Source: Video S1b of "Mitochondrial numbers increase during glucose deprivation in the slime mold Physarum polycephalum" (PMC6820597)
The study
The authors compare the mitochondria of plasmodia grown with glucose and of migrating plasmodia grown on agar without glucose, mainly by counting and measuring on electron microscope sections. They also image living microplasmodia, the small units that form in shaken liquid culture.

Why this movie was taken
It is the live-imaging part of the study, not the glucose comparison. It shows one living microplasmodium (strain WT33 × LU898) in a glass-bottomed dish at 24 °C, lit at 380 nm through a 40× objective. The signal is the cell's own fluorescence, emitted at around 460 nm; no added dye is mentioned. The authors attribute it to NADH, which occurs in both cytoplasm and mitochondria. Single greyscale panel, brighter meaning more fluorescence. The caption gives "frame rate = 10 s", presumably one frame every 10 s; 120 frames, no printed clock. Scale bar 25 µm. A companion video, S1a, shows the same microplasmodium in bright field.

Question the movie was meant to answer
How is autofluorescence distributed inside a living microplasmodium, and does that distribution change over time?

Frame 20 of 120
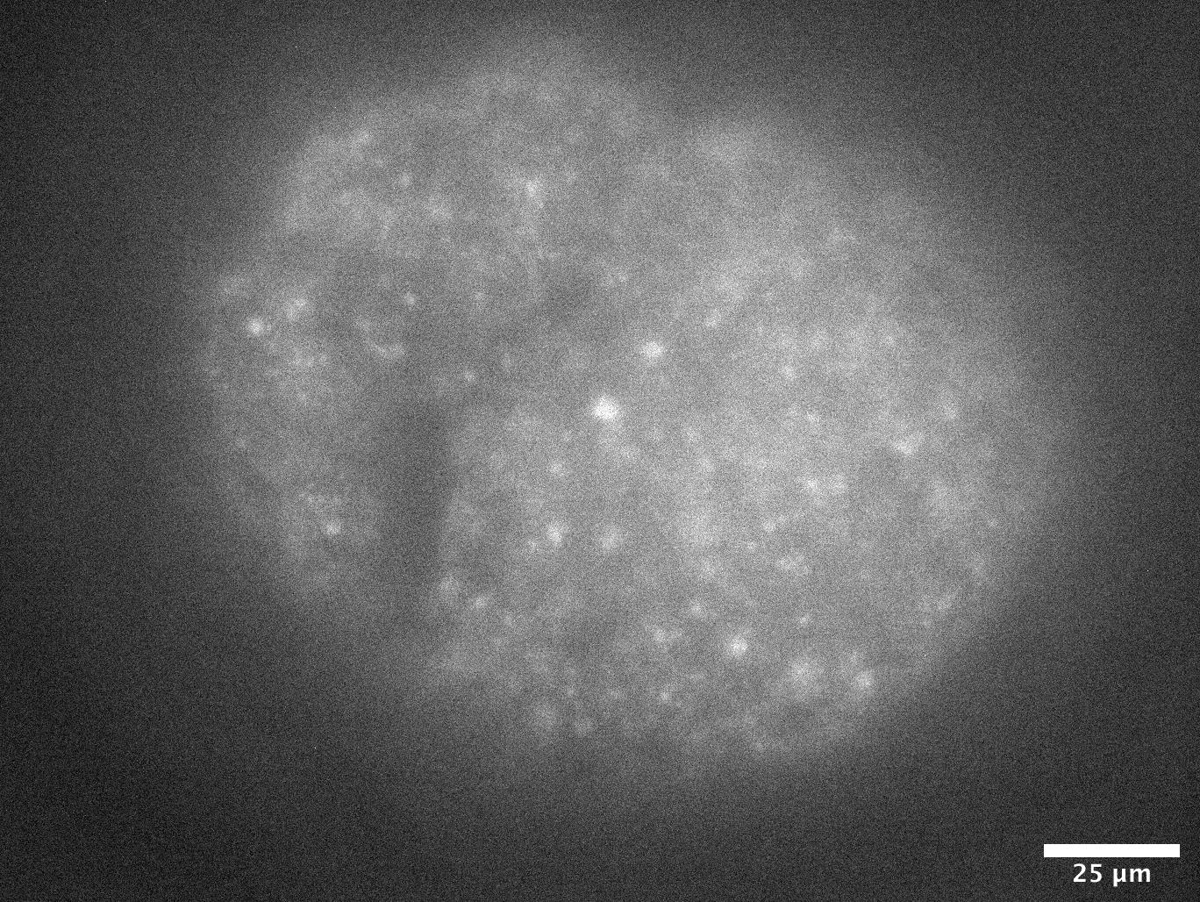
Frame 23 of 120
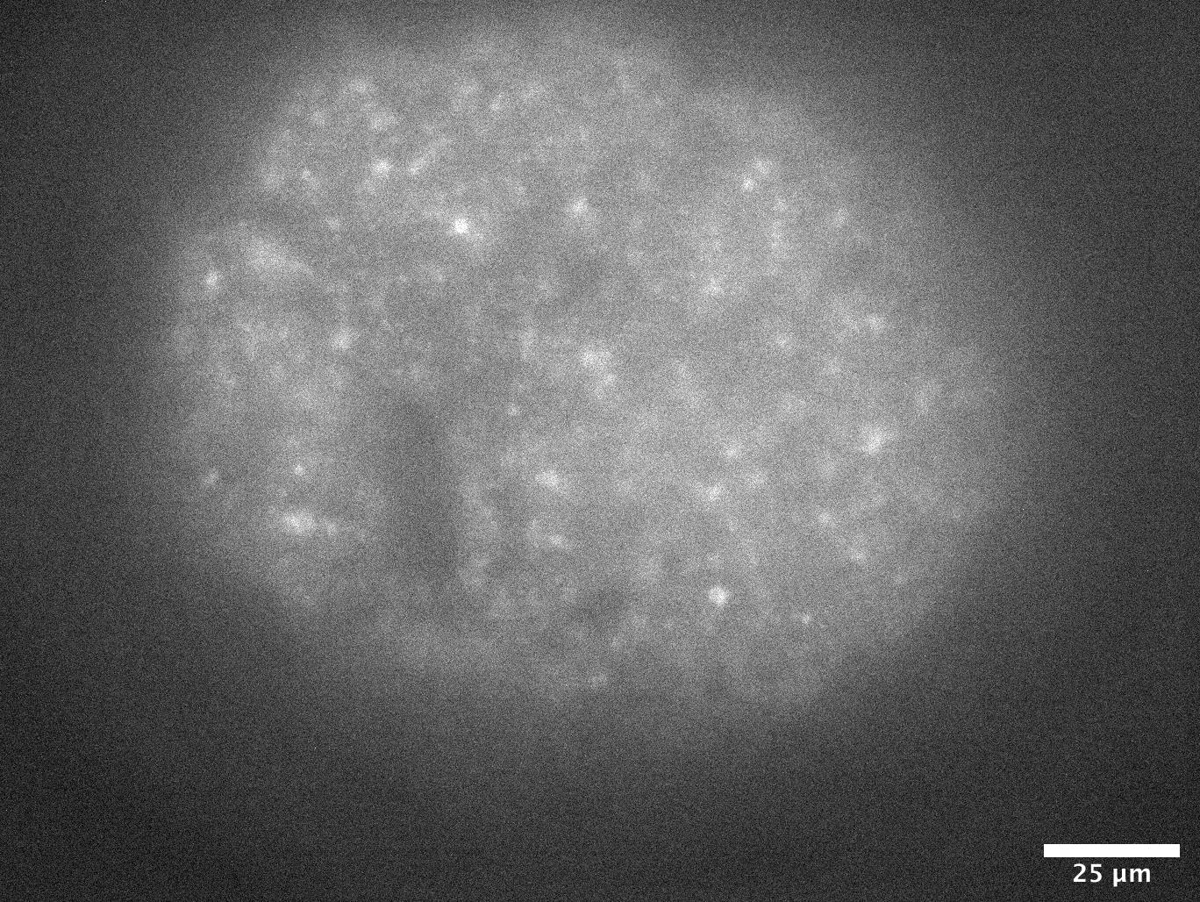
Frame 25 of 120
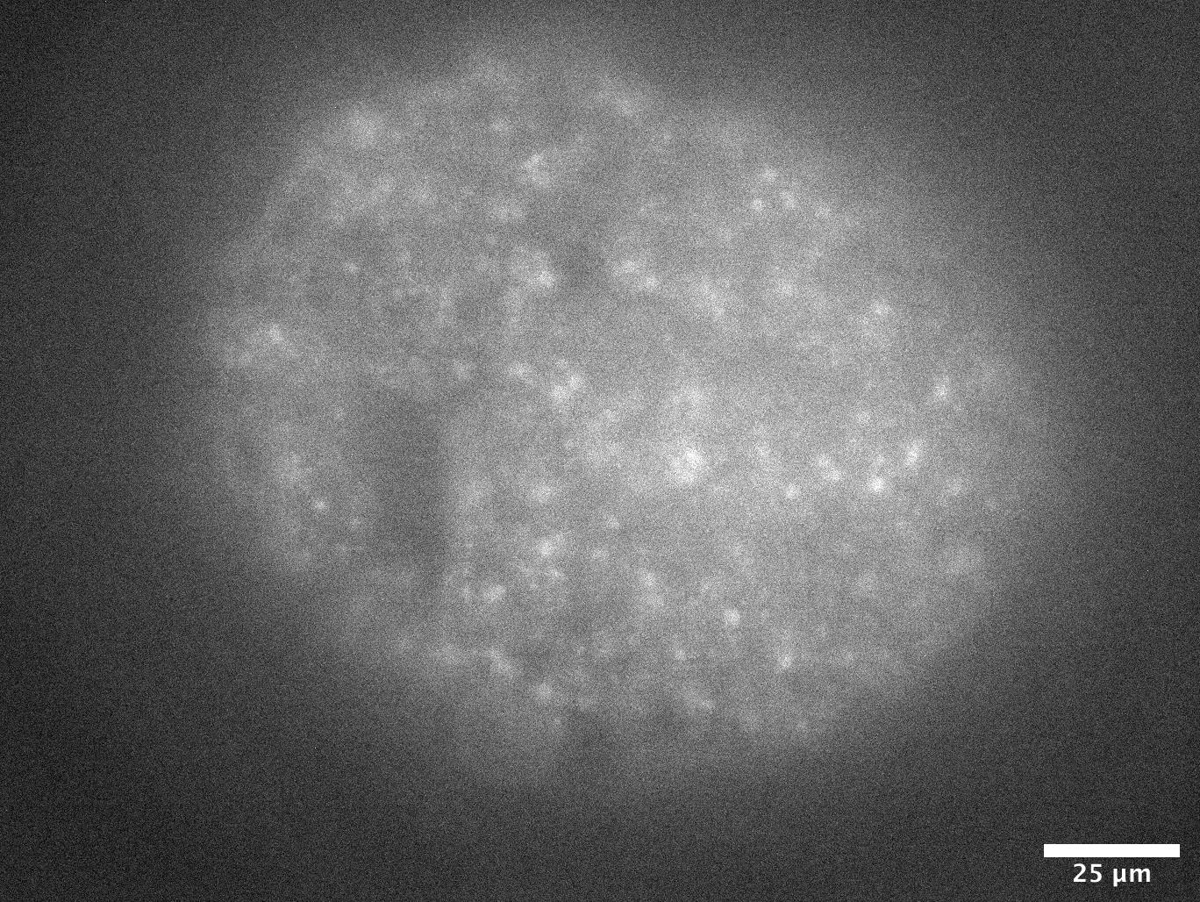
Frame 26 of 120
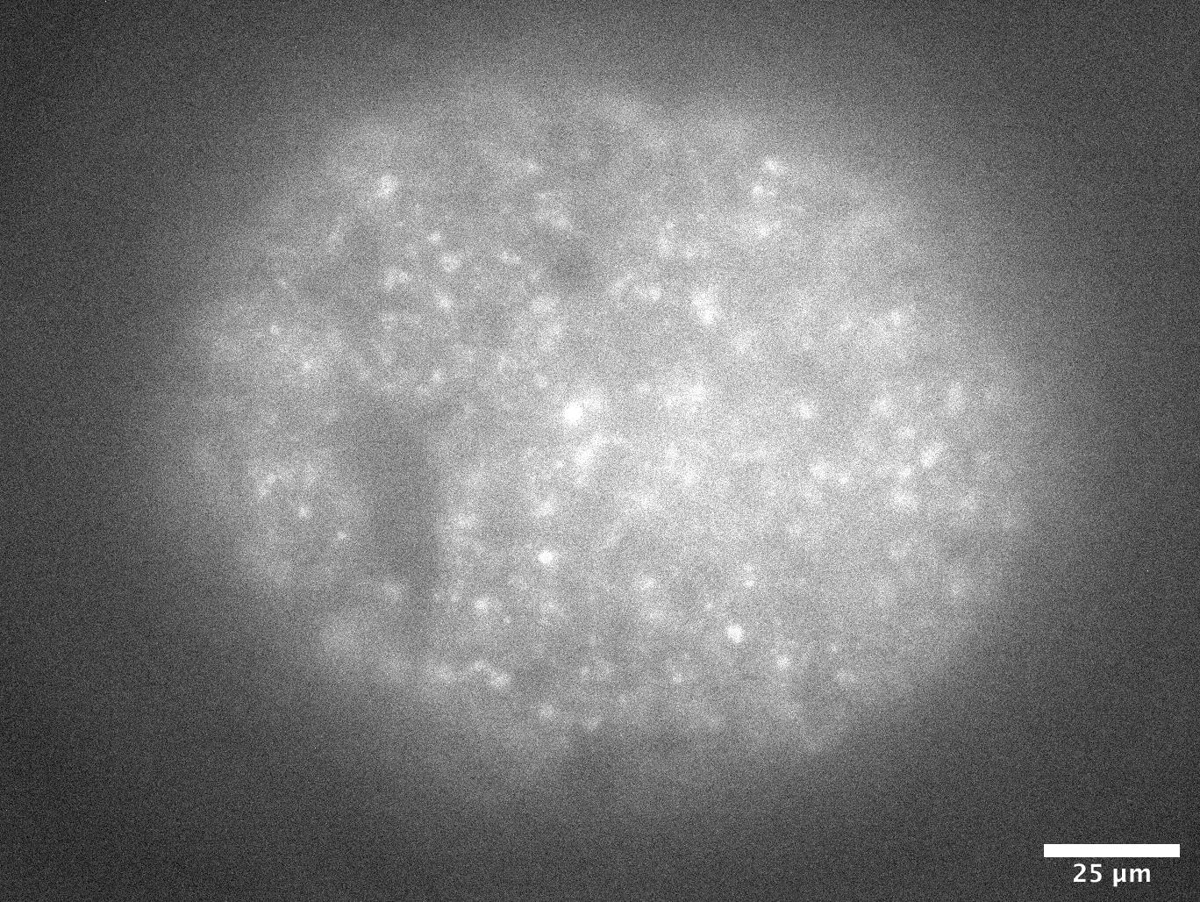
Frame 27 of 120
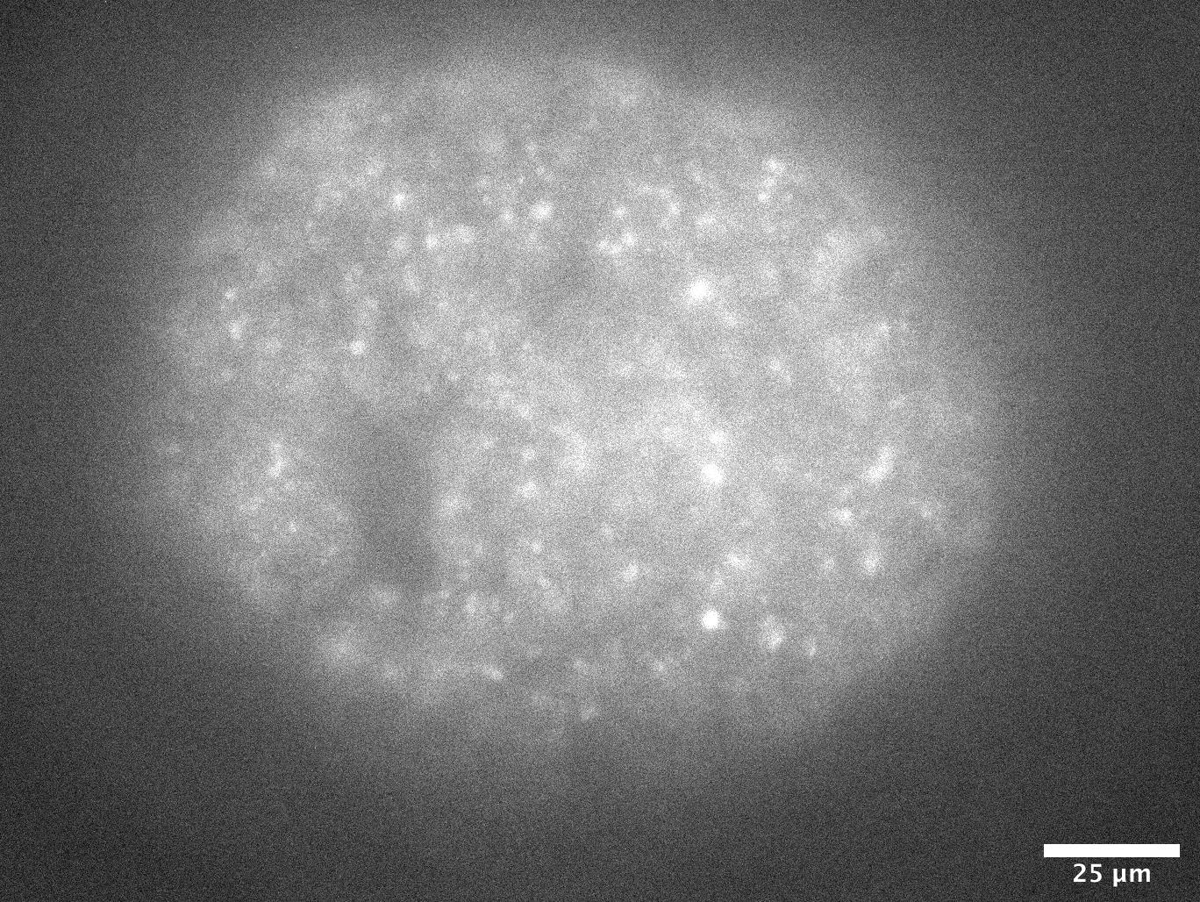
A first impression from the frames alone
Contraction switches at about 8 min from fast alternation between lobes to slower, nearly whole-cell breathing. Seen: from frames 18 to 47 the two lobes swell and retract alternately, and swelling passes from lower margin to side to top, with a mean period of about 47 s. From frame 51 most visible margins swell and retract nearly together, about every 105 s (fullest near frames 51, 61, 72, 83, 94, 105 and 116). The new period is roughly twice the old one, and the first whole-cell swelling raises the visible area by about a fifth. Known: Physarum droplets and microplasmodia show antiphase, travelling and synchronous contraction patterns, and plasmodia respond to near-UV and blue light. Inference: one cortical oscillator may change mode, with period and spatial pattern changing together. The 380 nm illumination, attachment to the glass or recovery from handling could trigger it. A near-doubling is suggestive, but one transition in one cell does not prove a period-doubling bifurcation.

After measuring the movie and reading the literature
Slime mould switches from rocking to slower breathing
In one recorded slime-mould cell, a contraction wave that ran around the edge about every 48 seconds gave way, about eight minutes in, to a slower rhythm of about 106 seconds in which most of the visible edge spread and shrank together.

Untested first: this is one switch in one cell. The only other movie is the same cell in bright field, and there is no unlit control, calcium signal or direct height measurement, so neither trigger nor mechanism can be tested.

A Physarum microplasmodium is one multinucleate cell whose actomyosin cortex contracts rhythmically. The first reader saw its rhythm change about eight minutes in. That is real, and appears in both optical channels.

From frame 18 to 47 a bulge runs clockwise round the margin every 48 s, nearly vanishing at the upper right. At 6 of 6 right-margin peaks the left margin is drawn in. At frame 48 the footprint starts to grow by 22% in 30 s. Afterwards, at 7 of 7 right-margin peaks the left margin is also out, about every 106 s.

The claim needs narrowing. The slow phase is not whole-cell: the upper-right margin stays quiet, and unevenness (m1) is as large as uniform breathing. The fast phase may be partly rocking of the whole cell. The period ratio is 2.20 (95% 2.08-2.31), not clearly a doubling. And the slow rhythm was already present on the left and lower-left margins before the switch (about 14 px), where left-hand peaks also alternate high and low.

Artefacts are unlikely. Specks in the water do not move together, as a stage shift would require. In the slow phase specks on all three sides examined move outward as the cell spreads (r = 0.60, 0.89, 0.49); in the fast phase they do not agree (0.74, 0.04, -0.31). Left and right specks do not, however, mirror each other in the slow phase (r = -0.16). The part above the frame is too small to supply the area.

I favour one contractile oscillator changing spatial mode, about 55%. In a droplet model waves beat faster than uniform oscillation. The halo weakens as the cell spreads (r = -0.97), suggesting flattening. Coexisting rhythms that exchange dominance remain possible, about 25%. Against them, the 48 s rhythm falls to 1-6 px afterwards, and late half-period peaks fit the slow rhythm's harmonic. Settling on glass, near-UV light or chance could each have set it off.

The source paper does not report it (text; Fig. 5). The nearest paper opened, PMC6478327, shows near 2:1 periods at rear and front of larger migrating cells. What is left as new is succession in time in one small cell with a simultaneous change of pattern. Two Takagi and Ueda papers on such transitions could not be opened and may already contain it. I class it as a new case of a known kind.

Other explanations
(a) Two rhythms coexist throughout and exchange dominance: about 25%. For: slow 14 px component at left and lower left before the switch. Against: after it the 48 s rhythm drops from 16-24 px to 2-6 px, then 1-4 px, and late half-period peaks sit at the slow rhythm's second harmonic. The first reader's refuting case, both rhythms throughout, is thus partly met before the switch and not after it.
(b) Period-doubling bifurcation: about 8%. For: alternating heights on the left arc. Against: 4 of 5 arcs do not alternate strictly; ratio interval 2.08-2.31 excludes 2, though with 6 intervals and 10 s sampling that exclusion is weak.
(c) Stage, focus or segmentation artefact: about 4%. Debris groups do not translate together (left-bottom dy r=-0.54 in the fast phase); bright-field outlines are sharp; fluorescence intensity steps are at frames 5, 26, 41, 53, not 48. Stage position was not recorded.
(d) Exchange with the part above the frame: about 5%. Fitted hidden cap 0-2 kpx against about 100 kpx swelling (frames 48-61); cap and visible area correlate positively (0.42). Cap is extrapolated.
(e) Aliasing at 10 s sampling: about 3%. Margins move smoothly in sequence at 4.8 samples per cycle; faster sampling would be needed to exclude it.
Trigger, separate question and untested: settling on glass about 40%, 380 nm light about 25%, no external trigger about 35%.
A part of the fast phase may be rigid rocking rather than cortical swelling; internal template scores of 0.2-0.5 could not settle it.

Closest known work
Nearest opened: PMC6478327 (same laboratory, related strain). Mesoplasmodium rear 1.20 min and front 2.40 min; another 0.57 and 1.14 min, with lateral contour waves, and lateral and standing waves in microplasmodia credited to earlier work. Same: a near 2:1 pair of periods, one close to ours (34 and 68 s against 48 and 106 s is the same ratio, not the same values), and contour waves. Differs: periods coexist in different regions of a large migrating cell; it says very small mesoplasmodia lack this. Left as new: the two periods following one another in one small cell, with the spatial pattern changing at the same time.

PMC4057197 (opened): travelling, standing, spiral and antiphase patterns in droplets, periods 1-2 min, waves faster than uniform oscillation in the model. In the passages read, no recorded switch from rotating to in-phase.

PMC6688797 (opened): one-dimensional model with global oscillation, boundary motion and polarity switching; its global oscillation moves no boundary.

PMC8782570 (opened): dominant contraction mode changes in a large network, about 100 s period; not a compact cell.

Not opened, seen only as references: Takagi & Ueda 2008, Physica D 237:420, on emergence and transitions of thickness-oscillation patterns, and 2010, Physica D 239:873, on rotating waves annihilated and created by a light pulse. Either may already contain this transition.

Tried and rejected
Otsu area and centroid in S1b: show the switch but depend on blur and intensity steps. Optical flow: rejected in the fast phase, its divergence does not match area (r=0.02; 0.87 in the slow phase). Drift by phase correlation and static-speck detection failed; small-range debris windows failed; single-speck chains drifted. Larger-range debris windows worked, but many slow-phase pairs were dropped for low score (40, 39 and 58 of 71 kept), mainly at large swellings. My first halo measure used a background strip that the cell's halo reached (background-area r=-0.79); it is withdrawn and replaced by two far corners. My earlier statement that no alternating cycles precede the switch was untested and is wrong for the left arc. Claim that the slow phase is whole-cell: rejected.

